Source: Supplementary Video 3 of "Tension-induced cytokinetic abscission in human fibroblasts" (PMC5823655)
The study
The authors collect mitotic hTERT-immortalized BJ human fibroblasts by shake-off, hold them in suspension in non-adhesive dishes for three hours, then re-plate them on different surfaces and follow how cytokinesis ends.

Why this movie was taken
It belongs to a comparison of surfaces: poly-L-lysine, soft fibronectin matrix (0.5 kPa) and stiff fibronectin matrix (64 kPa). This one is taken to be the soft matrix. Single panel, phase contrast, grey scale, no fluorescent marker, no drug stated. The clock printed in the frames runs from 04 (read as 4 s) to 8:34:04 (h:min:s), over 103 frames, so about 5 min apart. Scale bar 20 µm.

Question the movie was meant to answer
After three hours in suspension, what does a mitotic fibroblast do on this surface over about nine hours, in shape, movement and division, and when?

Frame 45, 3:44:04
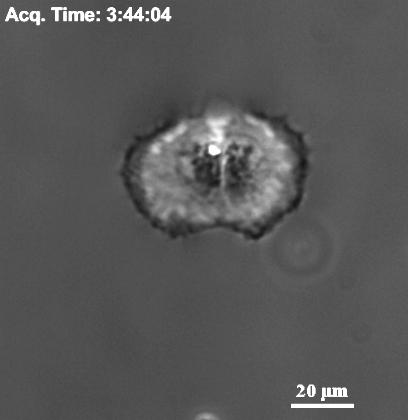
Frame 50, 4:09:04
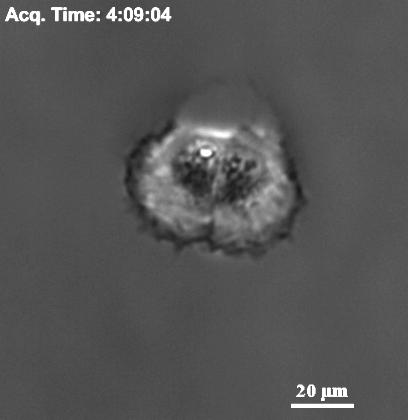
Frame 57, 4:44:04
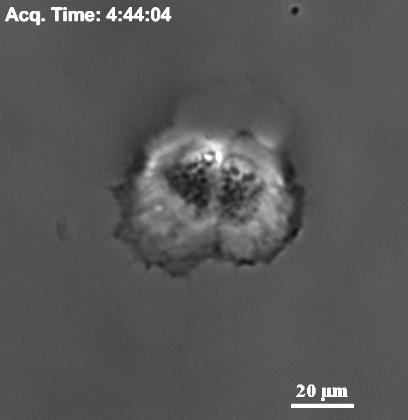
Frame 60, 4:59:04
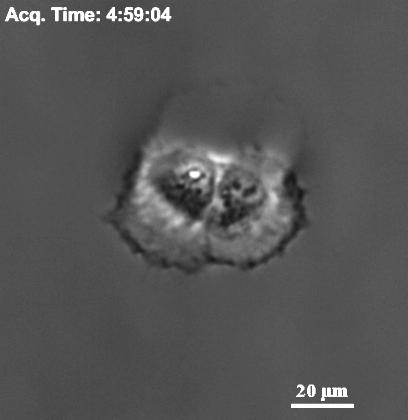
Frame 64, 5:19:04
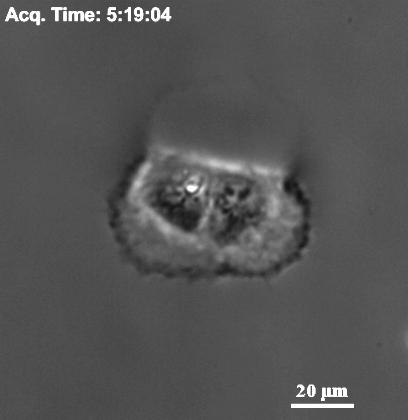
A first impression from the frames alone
The fan matures into a near-circular cap wider than its own base, as a pressurised compartment would. Seen: the fan begins as a low smooth bulge at 3:39. By about 6:59 its thin rim follows a circular arc roughly 70 µm across, while the bright root closing it is only about 45 µm long. The widest part therefore lies beyond the root. The rim has no spikes or ruffles, the interior has no organelles, and the fan does not retract for more than 4 h. Established: ordinary blebs retract within minutes, and spread lamellae usually ruffle or become concave between adhesions. Inference: an arc bulging past a narrower chord suits uniform pressure and tension (giant persistent bleb, blister or fluid pocket) better than a crawling sheet. Blurred dark bands beside the root corners may be steep, out-of-focus walls. Even as a flat two-sided sheet it needs roughly 7,000 µm² of membrane, more than twice the surface of a smooth 30 µm sphere. A thin stuck sheet, or a lifted film of the soft matrix, is not excluded.

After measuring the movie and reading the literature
Round clear fan, more likely sheet than bubble
One pair of dividing fibroblasts on soft matrix puts out a smooth, clear, round-edged fan about 70 µm wide; its far edge then hardly moves while the cells crawl away from it and it is almost invisible optically, so a very thin sheet fits better than a pressurised cell bubble, though its height was never measured.

The decisive test, the height of the fan, cannot be run: there is no z-stack and no label, and there is only one fan, in one cell pair, in one soft-matrix movie. What follows separates what is seen from what is inferred.

Seen: a smooth bulge appears at one end of the seam at about 3:29-3:39. By seven hours its thin rim follows an arc of about 36 µm radius, 69-72 µm wide, closed by a bright root 43-51 µm long. The first reader's shape description is right.

The conclusion drawn from that shape is not supported. The apex advanced only 9 µm over about 40 minutes, slow for a bleb, although five-minute sampling could hide short bursts. It then stayed within 2-3 pixels for four hours while the root receded 34 µm. Most of the fan's growth is the cell bodies leaving a nearly fixed edge, and about 89% of the fan covers ground they had occupied. After 7:00 one flank retreated about 5 µm while the other advanced, at constant radius, so the edge is neither inert nor wholly without retraction. The rim is a dip of 1-6 grey levels, against about 40 at the cell's own margin. A deep cytosol-filled lobe should be conspicuous; that step is inference, because phase contrast suppresses the middle of wide objects.

Two observations count against my preferred reading, a thin adherent lamella. The fan lacks the ruffled dark edge of all other margins, and it is fainter than most lamellae in the other movies, with practically zero contrast at its apex. A medium-filled blister or a lifted film of the soft matrix would also be that faint, and fine streaks at one corner suit a film under tension as well as a cell sheet. I put the lamella at 55%, matrix film 18%, medium-like blister 15%, cytosolic bleb 7%.

No such fan appears in three of three other movies, but none is soft matrix, so repetition is untested. The text passages read do not mention it. Figure 3A shows this very cell, cropped so the fan is left out and labelled 6 h although by eye it matches clock 7:49-8:04. Convex lamellae on soft gels are known in keratocytes, and a stationary lamellar edge has a standard explanation. What remains new is one example in a joined fibroblast pair, with its cause unknown.

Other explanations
1. Cytosol-filled pressurised giant bleb (about 7%). For: smooth arc, overhang beyond the root, no visible organelles. Against: 0.2 µm/min mean rise, where ordinary blebs expand in seconds to a minute (established knowledge); fixed apex with receding base; rim contrast only 1-6 levels. The overhang is not diagnostic, since fan lamellipodia also bulge past the body.
2. Blister filled with medium-like fluid under membrane or matrix film (about 15%). For: near-zero contrast, smooth rim. Against: nearly fixed apex, 89% overlap with old footprint; no sign of height, but height is untested.
3. Lifted, stretched or creased matrix film or gel (about 18%). For: 0.5 kPa substrate, corner streaks, flanks tied to cell corners, absent from the three other surfaces. Against: it starts as a smooth protrusion of the cell margin at about 3:29-3:39; no crease seen outside the fan.
4. Passive residue or retraction trail (about 4%). For: overlap, fixed apex. Against: initial 9 µm advance, later movement of both flanks.
5. Display, splice or drift artefact (about 1%). The rim recurs in every late frame and marks along the apex keep the same x for hours.

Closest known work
Nearest: PMC5039689 (opened in passages): fish keratocytes on 1.5 kPa fibronectin gels are rounded, with the highest lamellipodial curvature on soft gels, and their lamellipodia curve in x,z where they deform the gel. Same: convex sheet on a soft fibronectin gel. Left as new: a still-joined post-mitotic fibroblast pair, and an edge that stays put for four hours while the bodies leave it; one case only.
PMC3086868 (opened in passages): membrane tension and graded actin growth shape a fan lamellipodium; an edge is stationary when polymerisation equals retrograde flow. A non-bleb route to this outline; different cell and time scale.
PMC4328143 (opened in passages): stable blebs of zebrafish progenitors, a large persistent spherical front. Similar outline; differs in high contractility and rounded cells.
PMC4571092 (opened in passages): human dermal fibroblasts on 1.6 kPa fibronectin gel delay or fail abscission. Same situation; no fan in the passages read.
PMC13064307 (not opened; abstract opening): a large hyaline front in coronin-null Dictyostelium is populated by actin filaments.

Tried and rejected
Automatic rim tracing failed in frames 56-68 and 84; those fits were dropped. A first footprint mask leaked into shaded background and fan and gave 95% overlap; the stricter mask gave 89%. Before/after intensity of newly covered strips was confounded by halo and shading and separates neither reading. The claim that fan contrast equals an ordinary lamella was weakened after a check. A faint spot inside the fan at frames 86-89 lasted too briefly to test retrograde flow. Vertical stripes may be compression or shading. Root chord depends on threshold, so no contact angle is claimed. Searches on matrix delamination, arc edges and non-ruffling lamellae gave no direct match, which is weak evidence.

